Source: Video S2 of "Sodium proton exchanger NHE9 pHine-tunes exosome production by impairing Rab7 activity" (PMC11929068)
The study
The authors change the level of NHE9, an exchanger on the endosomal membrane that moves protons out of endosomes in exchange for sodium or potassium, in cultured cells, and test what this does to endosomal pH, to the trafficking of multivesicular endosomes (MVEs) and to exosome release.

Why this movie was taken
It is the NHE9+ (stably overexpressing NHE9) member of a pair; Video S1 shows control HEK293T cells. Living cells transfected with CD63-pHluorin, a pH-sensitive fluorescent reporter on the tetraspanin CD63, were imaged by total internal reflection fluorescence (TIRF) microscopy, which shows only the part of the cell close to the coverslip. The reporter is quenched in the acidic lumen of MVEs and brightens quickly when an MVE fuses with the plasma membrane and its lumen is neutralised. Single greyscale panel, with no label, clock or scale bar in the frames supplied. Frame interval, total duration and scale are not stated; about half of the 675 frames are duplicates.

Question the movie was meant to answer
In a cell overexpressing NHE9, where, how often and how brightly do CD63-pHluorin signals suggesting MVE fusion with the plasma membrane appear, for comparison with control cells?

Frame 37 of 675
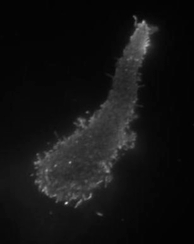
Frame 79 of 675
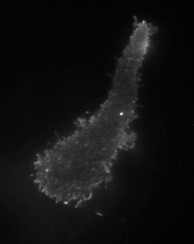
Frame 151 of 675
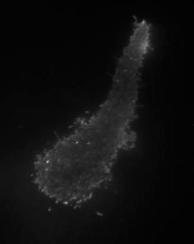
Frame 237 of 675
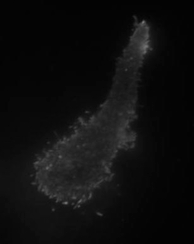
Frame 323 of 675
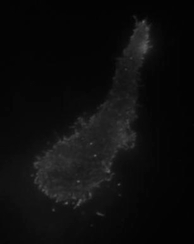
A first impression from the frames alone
A long-lived docking position early in the movie becomes a fusion site about 300 frames later. Seen: a faint CD63 punctum sits at one mid-body position in the sampled frames from 37 to 174. It brightens slowly, then shifts and fades. In frame 482 the spreading patch of the fusion at 479 is centred on nearly the same position, by eye within about 1% of the cell length. The notes list re-used fusion sites but do not link this fusion to an earlier non-fusing resident. Inference: a cortical docking place, such as a microtubule end, a tethering complex or an adhesion-associated patch, may outlive the endosome using it and serve successive endosomes. The first visitor left without a visible fusion and a later one fused. Chance overlap is the main rival, because there are several resident spots and about 17 flashes. The fusion at 553 also lies close to a different resident spot seen at about 294-409, but that match is looser.

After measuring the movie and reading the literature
Release flash close to an old spot's position
In one cell, 1 of about 20 release-like flashes appeared about one pixel from where a different glowing spot had sat and slowly brightened roughly 300 frames earlier, and with so many spots and flashes one such near-match is easily explained by chance, so a lasting docking place is not shown.

The tests that would establish a lasting docking place, many cells and a marker of tethers, adhesions or microtubule ends, cannot be run on this material, and the test that can be run does not clear chance.

What is seen is one site in one cell. In the NHE9+ cell a compact CD63-pHluorin spot sits near the upper margin of the broad body from about frame 9 to 180. Its amplitude rises about five-fold while the cell around it bleaches. Around frame 181 it hops roughly 3.6 pixels and then fades. At 479 a new burst appears near the vacated position with no precursor, spreads and decays within about four kept frames, as expected for exocytosis. Its centre is 1.1 pixels from the resident's mean position. The field is steady to a few hundredths of a pixel, so this offset is real and about four times the resident's wander: adjacent, not identical.

Placing all flashes against all earlier long-lived spots, 2 of 20 spreading flashes (81 and 479) lie within 1.2 pixels, 0.25 expected. That is p=0.025, but 0.14 at 2 pixels and 0.10 for the longest-lived residents. At least one such match arises in 22% of random maps, and overall distances are no shorter than random. The excess at 1.2 pixels survives three flash thresholds, so a weak effect is not excluded. Flash 553 is 3.4 pixels away and unremarkable. A one-frame spot at 259 looks like another visit, but a tenth of random positions have one. Two flash pairs lie within 1.5 pixels, against 0.2 expected, yet the excess vanishes at 3 pixels and over all 41 candidates.

The premise is also weak. The reporter is quenched in acidic endosomes, so a spot visible for 170 frames is not an ordinary acidic endosome waiting to fuse. It may be a neutral endosome, plausible with NHE9, a surface patch, or exosomes held under the cell. In the control movie one flash left a compact remnant for about 140 frames. That movie has 6 flash candidates and 1 resident, too few to test reuse. Whether the first occupant left without any fusion is also unsettled.

The source paper counts fusions and their brightness; Fig. 6 and the supplement plot no positions over time. The nearest published case is repeated exocytosis at one location for pHluorin receptors in neurons; docking and undocking of CD63 compartments is known in beta-cells. Left as new would be a non-fusing resident followed much later by a fusion there.

Verdict: observation confirmed at 1 site; lasting-site interpretation undecided, chance the likeliest account.

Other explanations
(1) Lasting cortical docking or fusion site serving successive endosomes, about 20%. For: 2 of 20 flashes as above; 1.1 px is probably under one MVE diameter (about 400 nm, Fig. 3A) if a pixel is 0.1-0.2 micrometre (no scale given, inference); 2 flash-flash pairs within 1.5 px against 0.20 expected, p=0.02, one being 169 and 241, 0.4 px apart. Against: flash-flash excess is absent at 3 px (p=0.21) and absent over all 41 candidates (2 against 0.94, p=0.23); single cell; post hoc; no docking marker. (2) The resident was not an acidic docked endosome but a pH-neutral endosome, surface CD63 patch or exosomes trapped under the cell: about 60% as the resident's identity, compatible with chance or with (1). For: the reporter is quenched in acidic MVEs yet the spot was visible for about 170 frames; in the control movie a flash at 33 left a compact remnant to about 177 (1 of 1). Against: this resident brightened gradually with no flash, and hopped. (3) The same vesicle waited and fused later, about 10%. For: position. Against: the punctum moved 3.6 px and faded, site at background in 465-477; a reacidified vesicle would be invisible, so not excluded. (4) Drift, splice or duplicate-frame artefact, below 2%: registration and the burst's spread exclude it.

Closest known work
Nearest: PMC4217495 (opened at passages): TIRF of pHluorin receptors in neurons; 12-19% of persistent exocytic events are followed by a second event at the same location, against about 2% in a random model; read as the same vesicle closing, reacidifying and fusing again. Same: a site seen twice with a pHluorin cargo, tested against random placement. Differs: neuronal receptors, the second event follows shortly, and the first is itself an exocytic event. What would be left as new: a non-fusing CD63 resident leaving, then an MVE fusion there about 300 frames later; here 1 site, not above chance. PMC11605659 (passages): CD63-EGFP compartments dock, undock and visit in beta-cells; no link to later fusion in the passages read. PMC10250740 (passages): lasting insulin secretion hot spots with ELKS, LL5beta, KANK1. PMC7190671 (passages): CD63-pHluorin exosome deposits stay mostly immobile under cells, supporting rival 2. PMC5839777 (keywords): the CD63-pHluorin assay; no hit for hot spot, docking or same-site terms. PMC6080937 (keywords): no hit for the same terms.

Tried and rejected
Flash 553 as a second case: 3.4 px, p=0.14. General shortening of flash-to-resident distances: none. Flashes 617 (1.07 px, does not spread) and 579 (1.61 px, spreads but below the main threshold) were left out of the main count; threshold sweep including 579 in a check. Edge-matched randomisation agreed with uniform. Time-reversed control: 0 of 20 within 1.5 px, too few expected to inform. The 259 spot as a third visit: 10% of random positions have one. Ring test for a release halo at departure: confounded by the moving spot; it does detect flash 479. Control movie: too few events. A first statistics run printed nothing and was replaced by a check. Resident contrast against random sites was inflated by rim structures and not used. Missing: more cells, and labelled tethering, adhesion or microtubule-end markers.

